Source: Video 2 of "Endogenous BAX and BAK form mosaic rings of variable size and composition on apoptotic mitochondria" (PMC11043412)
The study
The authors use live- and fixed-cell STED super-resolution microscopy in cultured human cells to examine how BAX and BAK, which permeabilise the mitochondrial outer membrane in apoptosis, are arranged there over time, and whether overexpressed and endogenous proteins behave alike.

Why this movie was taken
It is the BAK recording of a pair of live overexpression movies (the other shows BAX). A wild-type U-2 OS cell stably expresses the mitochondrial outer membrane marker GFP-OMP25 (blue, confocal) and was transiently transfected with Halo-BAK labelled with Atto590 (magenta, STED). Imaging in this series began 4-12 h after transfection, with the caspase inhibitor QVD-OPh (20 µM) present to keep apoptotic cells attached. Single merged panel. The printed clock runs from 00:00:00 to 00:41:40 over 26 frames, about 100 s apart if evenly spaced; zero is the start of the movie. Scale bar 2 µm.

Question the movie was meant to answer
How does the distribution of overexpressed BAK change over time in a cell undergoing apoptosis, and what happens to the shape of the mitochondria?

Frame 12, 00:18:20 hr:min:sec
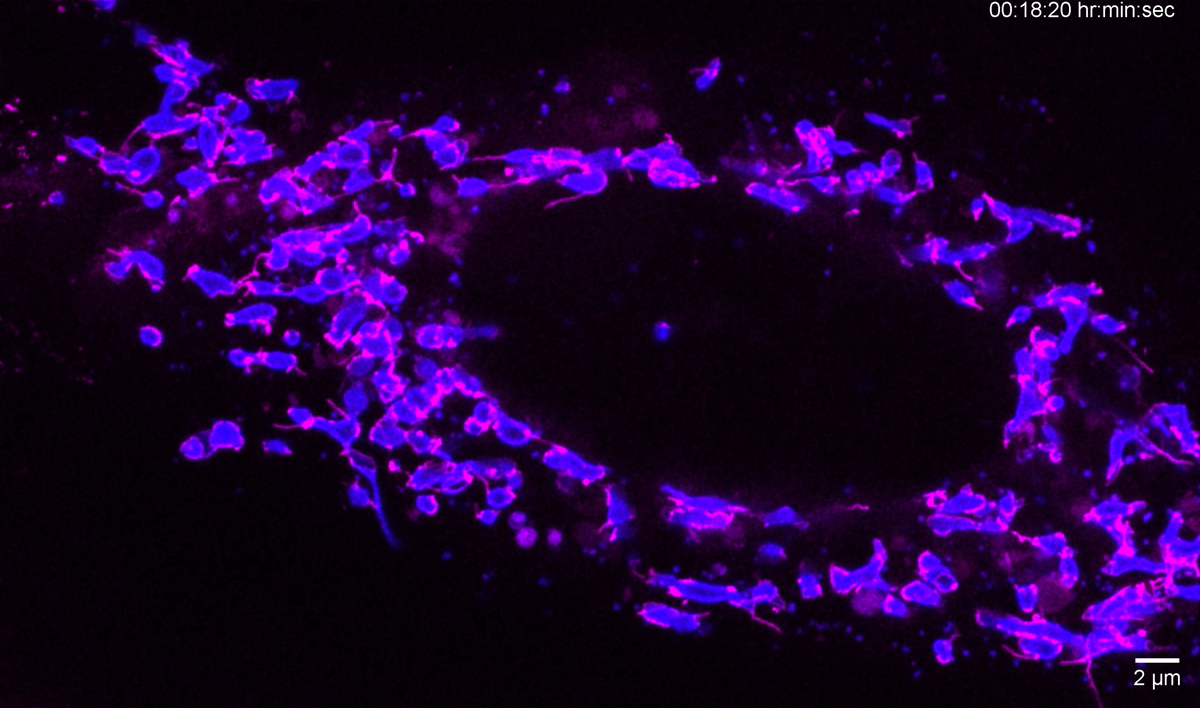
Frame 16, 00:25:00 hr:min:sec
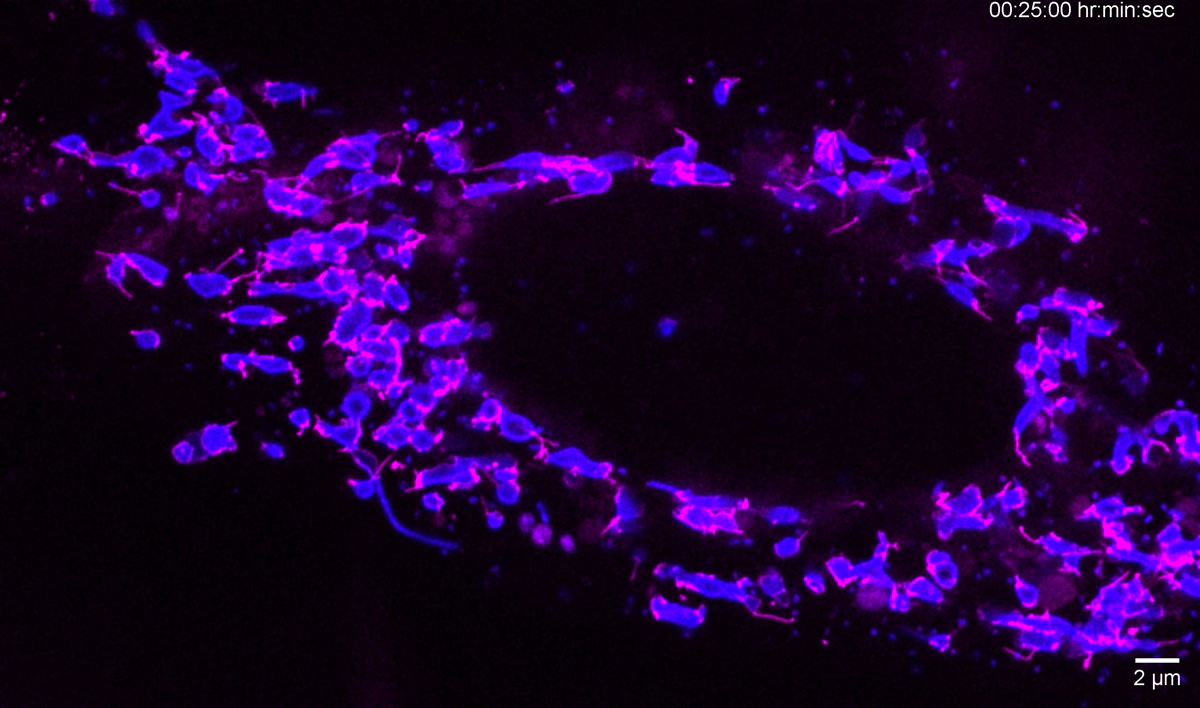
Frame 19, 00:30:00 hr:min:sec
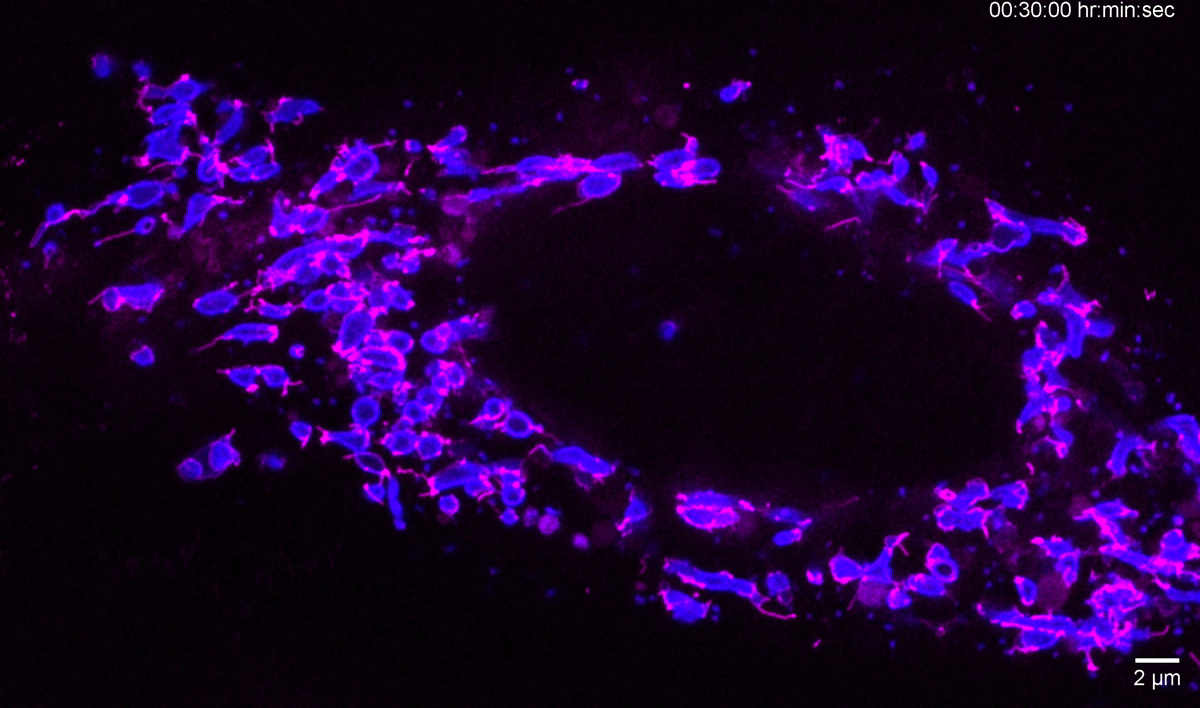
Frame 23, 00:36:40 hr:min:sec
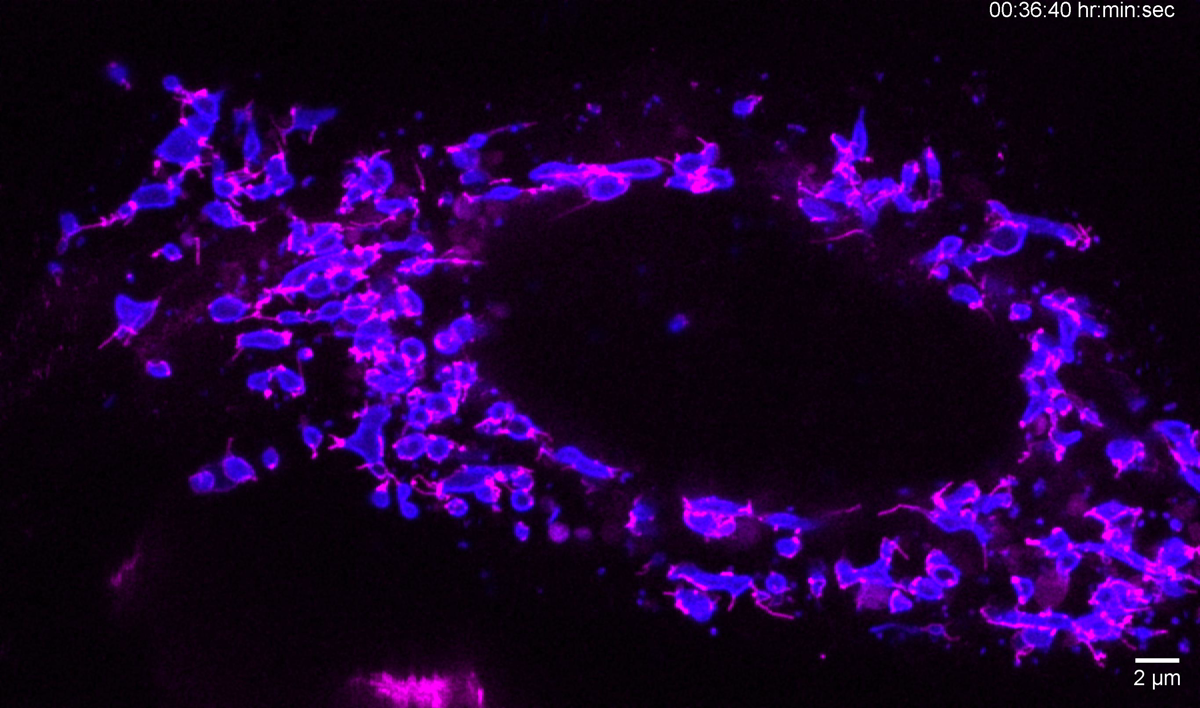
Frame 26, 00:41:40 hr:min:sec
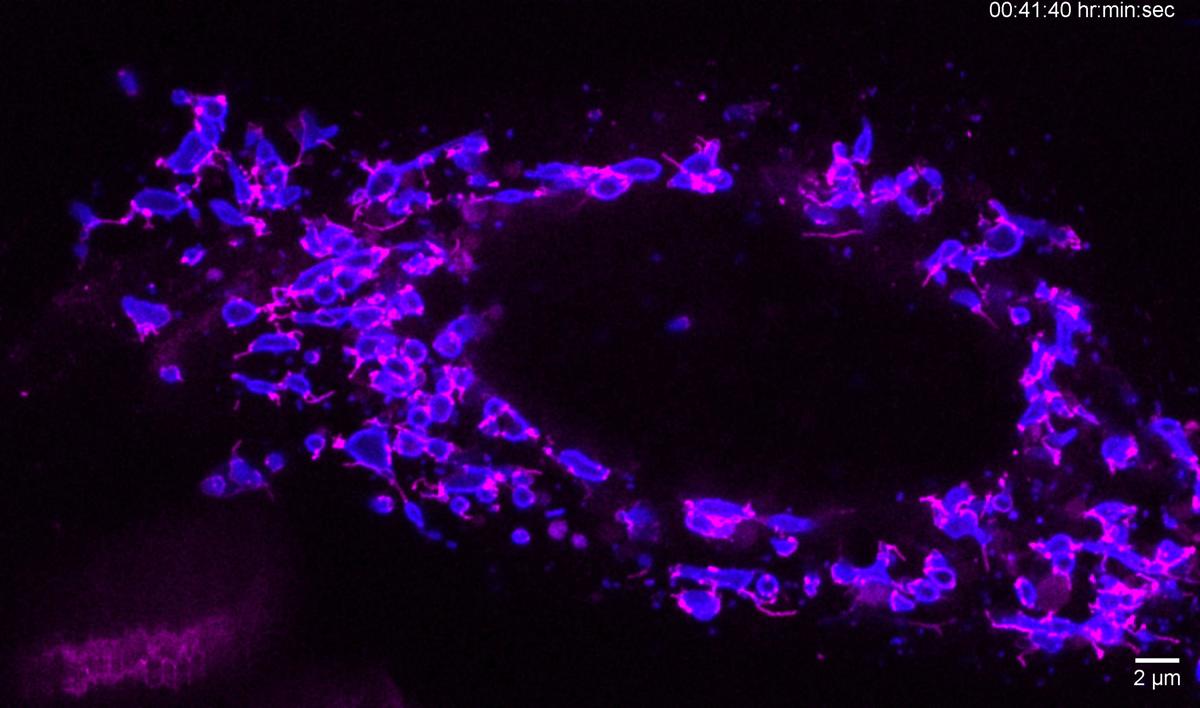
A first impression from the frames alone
A straight BAK-rich thread pivots about its mitochondrion, and an apparently free straight BAK rod lies beside it one frame later. Seen: the thread stays roughly straight while its direction changes over about 15 min, from outward and upward (frame 13), to level (17-18), to outward and downward (20-22). At frame 23 that attached thread is not visible, and a short straight BAK rod stands beside the small mitochondrion at a different angle, with no clear contact and little OMP25; it is gone at frame 24. Inference: this is either a tether under tension whose far end is carried by a motor, or a stiff BAK-lined tubule or filament that can detach. A slack outer-membrane tube would be expected to curl. The notes record the swinging but not the stiffness or the possible release. The link between thread and rod across the 100 s gap is a guess.

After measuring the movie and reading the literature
One BAK thread lets go and shortens
In one dying cell, one straight BAK-coated thread running from a small mitochondrion to a tiny membrane-marker dot swings round, lets go near the dot and shortens to a bright stub, while the "free rod" seen beside it most likely belongs to a neighbouring vesicle.

What could not be tested comes first: this is one thread and one release in one cell, in one plane at 100 s intervals, without a membrane or microtubule label, so tension, composition and cause are open. A test of a wider claim failed: other threads do not end on OMP25 dots more often than chance (5 of 133 thread-frames, 5.6 expected).

The paper calls the thin BAK-positive, outer-membrane-marker-poor strands seen on BAK overexpression "linkers". Neither Fig. 1 nor Fig. S1 follows their movement. The first reader saw one pivot and suspected it came off as a free, stiff rod. The pivot is real; the free rod is probably not.

The strand starts as a horn on a small mitochondrion at frames 9-10 and reaches 2.0 um by frames 20-21. In 12 of 12 traced frames it departs from a straight line by only 6-25 nm rms, while its tip turns from 27 deg above horizontal to 44 deg below. Much of the turn is shared with a neighbouring chain and a second thread (hand-read), but a linear fit of the flow explains only 14-23 of 64 deg, so some movement may be its own.

The tip lies within 4 px of an OMP25-positive dot in all 12 frames, where chance gives about 4%. At frame 23 the strand is gone, the dot remains with a BAK punctum, and the mitochondrion has a bright stub on that side. Stub plus dot hold 1-21% more BAK signal than the strand had, depending on background. BAK on the mitochondrion body rose too, so the match supports the reading but does not prove it. The simplest reading is that the link let go near the dot and the rest shortened. The mitochondrion was drawn out at frames 20-21, but it was already rounding at 22, and its later jump was mainly sideways, so recoil is not shown.

The rod at frame 23 meets a neighbouring BAK- and OMP25-positive vesicle through an L-shaped corner, and that vesicle had carried rods and caps before. Brightness cannot decide between the two origins. The rod is almost vertical, so scan stretching is possible. Other threads bend, against a generally rigid filament.

The nearest known result is tail-autotomy fission (PMC10998583). What is left as new is one BAK-loaded apoptotic example. The BAX movie showed none (0 of 1).

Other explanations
1. A stiff BAK rod detaches whole: 0.08. For: straight, OMP25-poor shaft; rod BAK (16.3k) is also not far from thread BAK (12.4k), so brightness does not exclude it. Against: stub plus dot already account for the thread's BAK; the rod joins another vesicle that had a rod before; other threads bend and kink.
2. Thread left the focal plane, stub and dot unrelated: 0.12. For: single plane, 100 s gap, mitochondrion-body BAK varies 9.5-19.5k (frames 18-25). Against: mitochondrion and dot both stay visible and a new bright stub appears on the thread side.
3. Dot only passively near the tip, not attached: 0.15. For: no general tip-dot association (5 of 133 against 5.6); dot and tip could share the same flow. Against: 12 of 12 frames within 4 px over a turn of about 70 deg; BAK punctum on the dot after release.
4. Motor moving the tip independently: 0.3 as a contributor. For: thread turned 64 deg over frames 16-22, linear fits of local flow give 14-23 deg. Against: the adjacent chain turned from -14 to +32 deg and a second thread from -26 to +42 deg (to frame 21; hand-read). Before frame 16 flow rotation was near zero while the thread angle changed by up to 12 deg, so some motion is its own or tracing error.
5. Rod shape is a slow-scan smear of the neighbour's cap: 0.25. For: near vertical; 11 segments within 3 deg of vertical where about 6 expected; vertical streaks at frame 21. Against: oblique straight rods on the same vesicle at frames 13-14.

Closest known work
Nearest opened: PMC10998583 (passages; Liu et al. PNAS 2024, tail-autotomy fission): thin OMP25-labelled tubules extend from mitochondria, then disconnect or retract; tensile force drives this and can pull out matrix-free outer membrane. Same: thin protrusion, disconnection or retraction, membrane piece left. Differs: there OMP25-positive tubules without apoptosis or BAK. Left as new: one BAK-loaded, OMP25-poor example in apoptosis that lets go near a dot and shortens.
PMC11043412 (opened; source): same structures named linkers, no dynamics described in what I read.
PMC8901441 (opened at passages): BAK lines, arcs and rings on mitochondria by single-molecule imaging (mean ring radius 18 nm), far below these micrometre threads.
PMC7478960 (abstract only): KIF5B-driven mitochondrial tubulation. PMC4755111, PMC9607731 (abstracts only): BAX or BOK assemblies and rings.

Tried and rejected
Generalising tip dots to other threads: 5 of 133 other thread-frames against 5.6 expected; the same detector found 10 of 10 for this thread (thread-frames, not separate threads). Rod identity from brightness: neighbour cap varies 7.4-21.6k, not decisive. Exact BAK conservation: mitochondrion body also changes, so supportive only. Global drift as cause of the swing: under 5 px/frame, rejected. Linear flow as a full account: only 14-23 of 64 deg. Axial recoil: displacement mostly sideways, mitochondrion-dot distance unchanged, not shown. Free-rod candidate near (840,230), frames 14-26: lengthens, bends and abuts out-of-focus OMP25, not clearly free. Two wrong candidate mitochondria examined first. A drift call failed on a library argument, rerun in a check.

